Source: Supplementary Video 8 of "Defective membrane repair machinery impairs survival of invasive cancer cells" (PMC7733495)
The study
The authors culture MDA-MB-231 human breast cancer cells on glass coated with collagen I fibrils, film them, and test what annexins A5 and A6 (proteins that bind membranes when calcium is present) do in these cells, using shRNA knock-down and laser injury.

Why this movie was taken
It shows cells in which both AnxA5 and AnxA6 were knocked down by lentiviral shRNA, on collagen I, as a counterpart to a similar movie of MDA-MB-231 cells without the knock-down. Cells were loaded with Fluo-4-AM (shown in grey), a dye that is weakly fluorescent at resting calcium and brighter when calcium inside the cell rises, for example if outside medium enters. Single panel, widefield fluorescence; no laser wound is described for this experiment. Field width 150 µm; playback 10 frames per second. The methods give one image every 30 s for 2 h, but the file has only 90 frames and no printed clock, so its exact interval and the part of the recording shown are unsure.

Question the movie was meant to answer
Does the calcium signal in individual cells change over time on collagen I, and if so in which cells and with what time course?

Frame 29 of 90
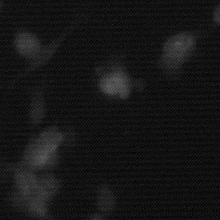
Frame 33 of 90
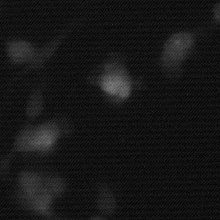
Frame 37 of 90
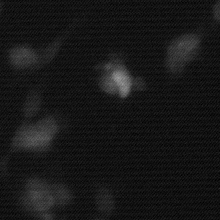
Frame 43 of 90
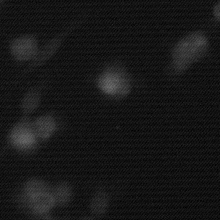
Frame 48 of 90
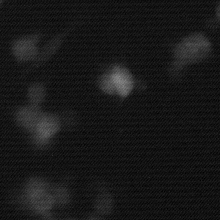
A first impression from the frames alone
One annexin A5/A6-depleted cell runs a sustained calcium rhythm that slows step by step. Fluo-4 in this cell alternates between high and low about fourteen times. Peaks are three to four frames apart until frame 48, about five frames apart to frame 78, then seven. In frames 61-70, 72-79 and 83-87 its outline stays similar at high and low signal, so thickness explains the changes poorly. The background does not mention oscillation; its stated cause of a rise is entry of outside medium. From general knowledge, regular cycles of minutes fit ER release and store refilling or rhythmic channel entry. Repeated mechanical tears would need a periodic strain. A lengthening interval would follow from weaker receptor drive or slower refilling (inference). Frames are sparse, so a faster rhythm could be aliased.

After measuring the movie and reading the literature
Flashing calcium in an annexin-depleted cell, already reported
One cancer cell lacking two membrane-repair proteins flashes with calcium about every three to seven movie frames, but the authors describe and plot this themselves; the only unremarked detail, in that one cell, is that the flashes first come closer together and then further apart.

What cannot be said comes first. No tear dye, calcium-free medium, store or channel block, faster imaging or scrambled-shRNA calcium movie exists here, so the calcium source, and any dependence on annexins, are untested.

What is seen: in one cell of one movie, the wedge-shaped cell of the central pair, Fluo-4 brightens for one or two frames and falls back 15 times between frames 24 and 85. Light summed over the whole pair rises up to 1.9-fold. In 15 frames measured between 66 and 87 the cell's outer edge moves at most three pixels while its level varies from 26 to 89. Four other regions of the field stay flat. Thickness, focus and lamp changes are therefore poor explanations.

The first reader needs correcting. Flashes at 5, 11, 17 and 20 come earlier, so the interval shortens from six frames to three before lengthening to five and seven. Slowing holds for a curated peak list from frame 24 (rho 0.85) and more weakly for automatic pair peaks (0.57). It is absent in the automatic strip trace (-0.15), unclear once early flashes are included (0.32), and its last step is one interval. The left partner also flashes irregularly. The two cells overlap, so assigning peaks before frame 60 is inference, and a fit meant to separate them failed.

The inferred cause is an intracellular release-and-refill or channel oscillator, since cycles are fairly regular and the outline unchanged. Repeated tearing is less likely but not excluded. Aliasing could produce part of the drift.

The control movie does not settle specificity. I verified two isolated events there (frames 29-34 and 84), but that file is clipped and saturated, and automatic counts in it give 12 and 7 irregular peaks. Absence of rhythm in controls is not shown.

The source paper already reports the finding. It says fluorescence 'oscillated' like 'a flashing light', judges serial damage and repair unlikely, and suggests mitochondrial uptake of excess calcium. Fig 9b marks this pair, and the blue trace of Fig 9c matches the movie peaks within a frame. Fig 9b implies about two frames per minute and Fig 9c one, so the cycle is either about 1.5-3.5 or 3-7 minutes.

Related oscillations are known after IP3 receptor 3 silencing in breast cancer lines and with carbachol in BT20 cells. What remains is the drift of one cell's interval, tentative and of small interest.

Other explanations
Repeated tear and reseal, about 20%: for, collagen injury is the paper's premise; against, regularity and unchanged outline, and the authors call it unlikely. Not excluded, no dye.
One unrepaired tear with mitochondrial buffering (authors' view), about 30% as the trigger, overlapping the best explanation: for, the knock-down impairs repair after laser injury (Suppl. Fig 6 legend); against, signal returns near baseline and dye stays in the cell.
Thickness, focus or overlap, under 5% as sole cause: against, whole-pair light rises up to 1.9x with fixed edges. Overlap does distort single peaks and assignment.
Lamp or display change: against, four other regions stay flat.
Aliasing of a faster rhythm, about 25% for the apparent slowing: flashes last one or two frames.
Failing cell slowing down: possible, untested.
Annexin loss as the specific cause: cannot tell; 1 cell and no matched control.

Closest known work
Nearest, opened: PMC7733495, the source: same cell, same oscillation, same argument against serial tears. Left as new: only the drift of the interval in that one cell, already visible in its Fig 9c.
PMC5641133, opened in passages: IP3R3 silencing reveals an oscillating calcium profile and slows migration in breast cancer lines including MDA-MB-231; different knock-down.
PMC8749845, opened in passages: carbachol-induced oscillations in BT20 cells, 2-3 per 5 min without external calcium; different line and stimulus.
PMC7895973, abstract only: calcium imaging of laser wounds in MCF7; no oscillation mentioned in the abstract.
Searches 28 and 38 showed no other paper linking annexin loss to calcium oscillation; searches cover titles and abstracts only.

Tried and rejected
Two-ellipse fit to separate the cells: parameters hit bounds and swapped, discarded. Automatic strip peaks: contaminated by the neighbour, no trend. Signal-area correlation: uninformative, fixed threshold. Control boxes and bright-cell tracking in Video 4: clipped or saturated, cannot show presence or absence of rhythm. Fig 9c not available in the sandbox, peaks read by eye.

